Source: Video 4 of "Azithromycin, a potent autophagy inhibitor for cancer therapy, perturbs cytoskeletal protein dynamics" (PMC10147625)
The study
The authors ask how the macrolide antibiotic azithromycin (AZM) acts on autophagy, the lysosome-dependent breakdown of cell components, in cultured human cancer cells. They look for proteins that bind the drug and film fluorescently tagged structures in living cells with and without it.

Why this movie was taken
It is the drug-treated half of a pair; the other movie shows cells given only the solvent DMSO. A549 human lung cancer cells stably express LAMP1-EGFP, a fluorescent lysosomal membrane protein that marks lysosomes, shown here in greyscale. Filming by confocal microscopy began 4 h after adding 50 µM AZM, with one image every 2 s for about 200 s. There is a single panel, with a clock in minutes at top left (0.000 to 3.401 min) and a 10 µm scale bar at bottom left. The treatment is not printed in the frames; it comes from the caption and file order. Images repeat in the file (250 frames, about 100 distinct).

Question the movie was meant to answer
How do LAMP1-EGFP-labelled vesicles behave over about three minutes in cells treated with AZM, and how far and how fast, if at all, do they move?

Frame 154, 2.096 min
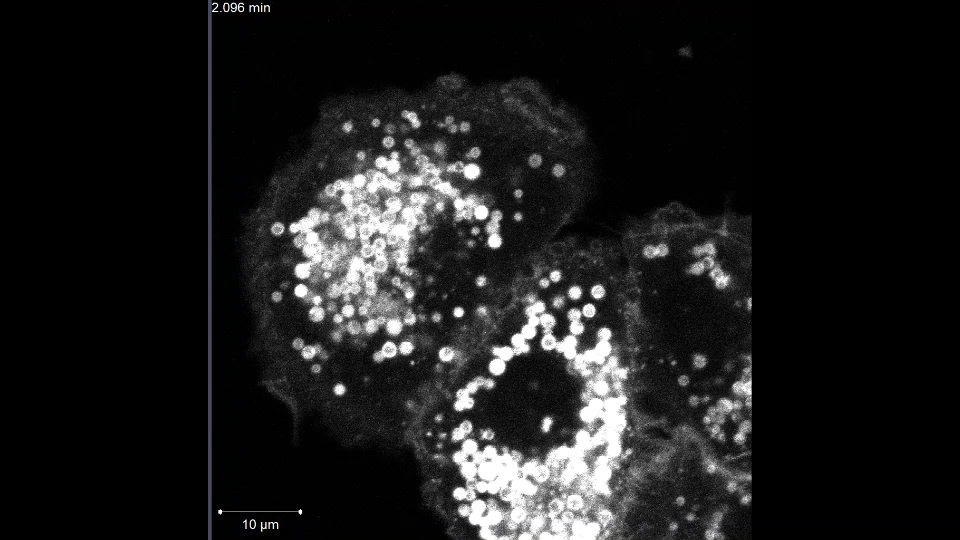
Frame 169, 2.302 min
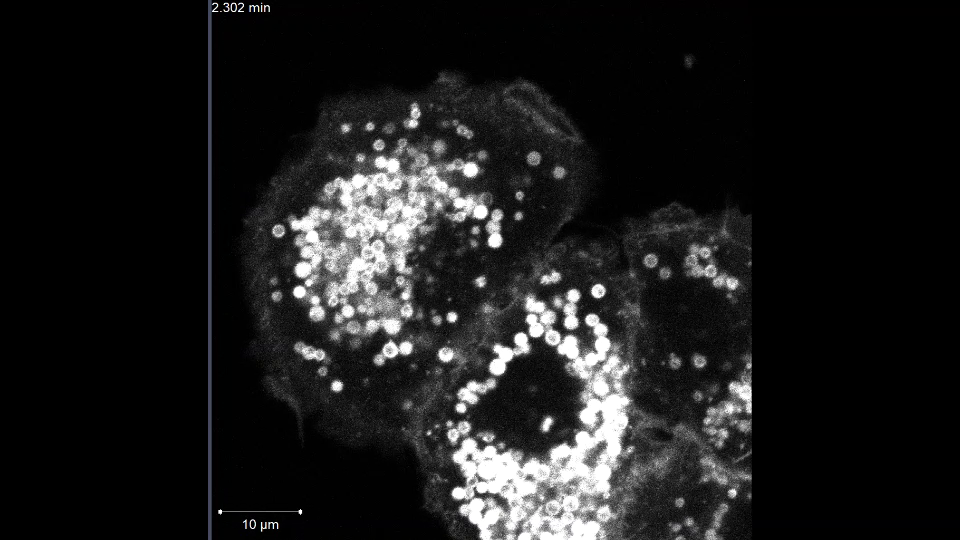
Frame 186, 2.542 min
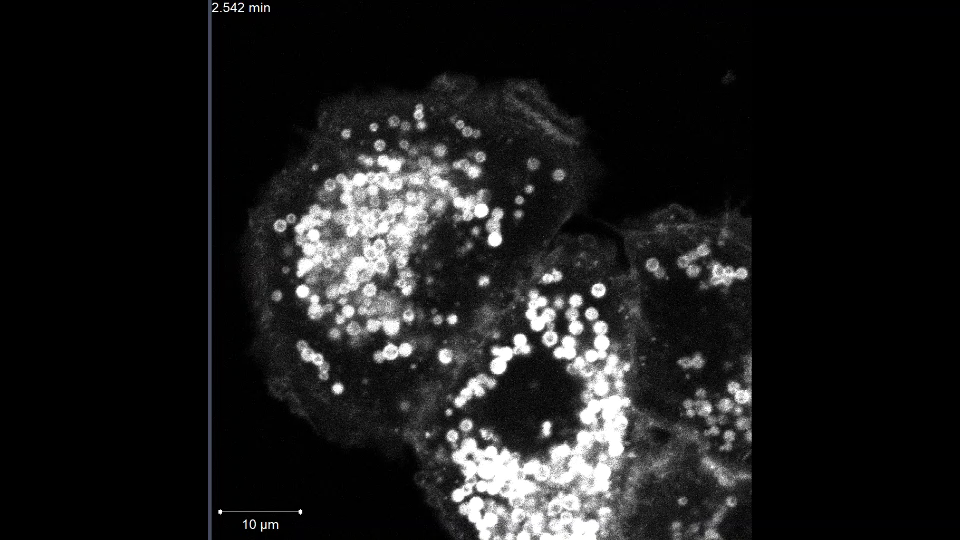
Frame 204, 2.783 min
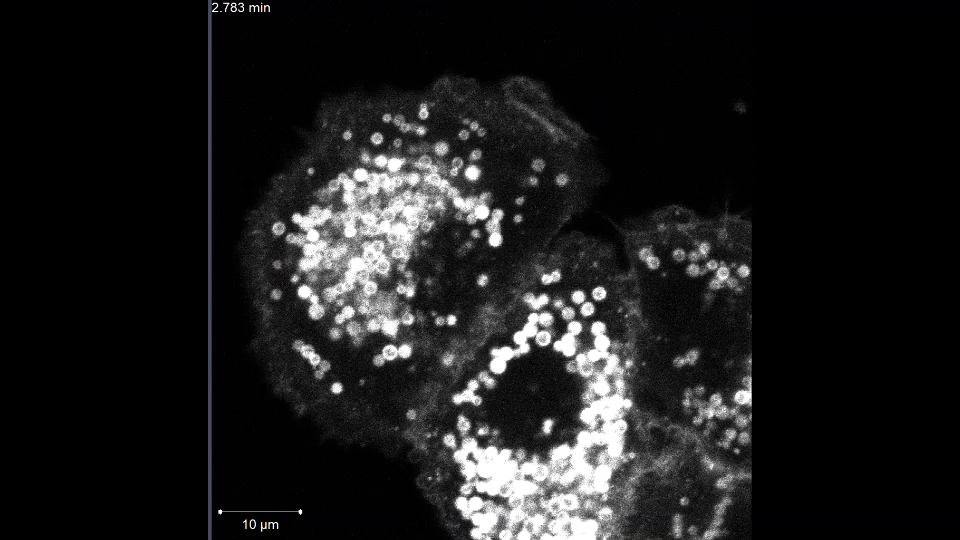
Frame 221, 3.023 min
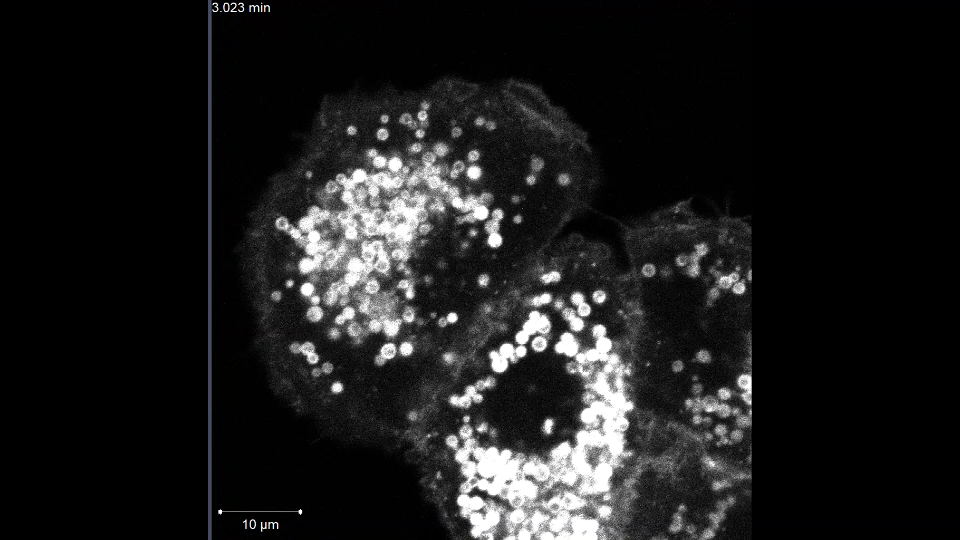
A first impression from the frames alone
A new lysosome contact lasts to the end of the movie (about 75 s) without visible merging. The notes follow the small vesicle creeping toward a lone lysosome at 2.096 min but not what came next. The sampled frames show the two touching by about frames 163-171 and still a two-lobed doublet in the same place at 3.401 min. This outlasts the roughly 20 s contact the notes call the most durable. Contacts therefore probably fall into at least two classes: brief collisions, and stable docking that does not proceed to full fusion. If lumenal contents do not mix either, the block would lie after tethering, at the SNARE or membrane-remodelling step, rather than in transport. Full fusion should round a doublet up. Brief content exchange would be invisible with a membrane marker.

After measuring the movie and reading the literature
Two lysosomes touch and stay unmerged
In one drug-treated lung cancer cell a small lysosome drifts up to another and the two stay side by side for at least 74 seconds, which is about how long lysosomes in untreated cells are already known to stay attached without merging.

What cannot be tested comes first: the movie has one membrane marker in one plane, so a physical tether, content mixing and any molecular block are untested, and there is one movie per condition.

The observation itself holds, for one event. In the middle azithromycin-treated cell a small LAMP1-EGFP vesicle comes into focus beside a lone lysosome, closes from 2.06 to 1.18 µm over about 14 s and stays at 1.17 ± 0.04 µm to the end, at least 74 s. Repeated frames and drift do not explain it.

The two lobes move together more than chance: their displacements over about 10 s correlate at 0.78 and 0.64, matched by 0 of 2,322 non-contact pairs and 0 of 25 simulated independent lobes fitted in the same way. The lone lysosome is slower after contact than in any earlier window tested. Against a tight link, the coupling is well below that of simulated rigid pairs, and single-image steps hardly correlate in y. A loose or turning tether, or a shared anchor, fits. Closeness alone is weak evidence, since random long tracks stay this close in 27-49% of draws.

Two further doublets in the same movie are long: one over the nuclear zone lasts all 100 images, and one stays tight for about 95 s before loosening. Only 2 of 190 automatic AZM contacts with a seen start, and 0 of 96 in DMSO, reach 60 s, but tracking lost many of both. Overall survival is similar in the two movies. Two classes of contact are therefore possible but not established, and no AZM effect on contact lifetime is shown.

The inference of a block after tethering is not supported. It assumes that touching lysosomes should soon fuse. In untreated HeLa cells with the same kind of marker, tethers last 62 s on average and most end by separation (PMC9437119), so 74 s without rounding up is expected with no drug. The authors conclude from LC3/LAMP1 images and electron microscopy that AZM does not block autophagosome-lysosome fusion, and dextran reaches LAMP2 vesicles; neither tests lysosome-lysosome fusion.

The paper uses this movie for speed and displacement only (Fig. 4f and Methods). What remains new is one ordinary lysosome doublet seen in an AZM-treated A549 cell. Whether AZM prolongs such tethers needs matched contact lifetimes from the authors' ten fields per condition.

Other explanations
(a) Two slow neighbours, no tether, possibly at different depths: about 15%. For: random long AZM tracks stay within 1.55 µm for about 70 s in 27-49% of draws; the small lobe moved in depth. Against: shared displacements matched by 0 of 2,322 pairs, and distance as steady in 1 of 167 slow-slow pairs.
(b) Both held by one common structure (ER, microtubule, cortex): about 15%. For: both are slow together, and coupling is partial, not rigid. Against: nothing decisive; no other channel.
(c) Fusion arrested after tethering, at the SNARE or membrane-remodelling step: about 5%. For: no rounding. Against: 74 s without fusion is normal in untreated cells; the authors conclude that AZM does not block autophagosome-lysosome fusion, and Fig. S7 shows dextran in LAMP2 vesicles. Neither tests lysosome-lysosome fusion directly.
(d) Repeated frames, drift or a fitting artefact: excluded.

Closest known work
Nearest, PMC9437119 (opened, passages): LAMP1-mGFP in untreated HeLa cells. Stable tethers (>10 s) involve 26% of lysosomes and last 62.2 s on average; most untether rather than fuse, and blocking untethering prolongs tethers and lowers motility. Same: LAMP1 doublets lasting about a minute without fusion. Different: cell type, no AZM, better resolution. Left as new: only that such a doublet is seen in an AZM-treated A549 cell.
PMC8186482 (opened, passages): VAMP7+VAMP8 knockout HeLa cells accumulate tethered and hourglass late endocytic organelles by EM while delivery continues. Different: genetic, fixed EM, no lifetimes.
PMC12143387 (abstract only): HOPS-dependent tethering lock on Syntaxin17 loss in Drosophila.
PMC8514493 (abstract only): prefused lysosome clusters on autophagosomes, VAMP8.
Searches on AZM returned no direct test of AZM on lysosome contacts.

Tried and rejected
Two contact classes: not established. Automatic contacts, AZM 423 and DMSO 232; survival at 10, 20, 30, 60 s is 0.76, 0.51, 0.41, 0.22 and 0.76, 0.49, 0.42, 0.17. Contacts of 60 s or more: 6 of 423 and 1 of 232; with a seen start, 2 of 190 and 0 of 96. A two-rate model wins in AZM (9 s and 83 s, AIC gain 38) and slightly in DMSO (8 s and 68 s, gain 3.6). Rejected as proof: tracking lost 76 of 190 AZM and 62 of 96 DMSO contacts, the focal one was logged as 55.6 s, several long entries were crowded or saturated by eye, cut-offs differ between movies, and mixed mobilities alone give two rates.
A DMSO pair near (460,120) stayed within about 1-1.7 µm for some 145 s with variable distance (s.d. 0.27 µm), not a steady doublet.
My earlier s.d. null (0.025% of draws) compared unequal localisation errors; the a check controls replace it.

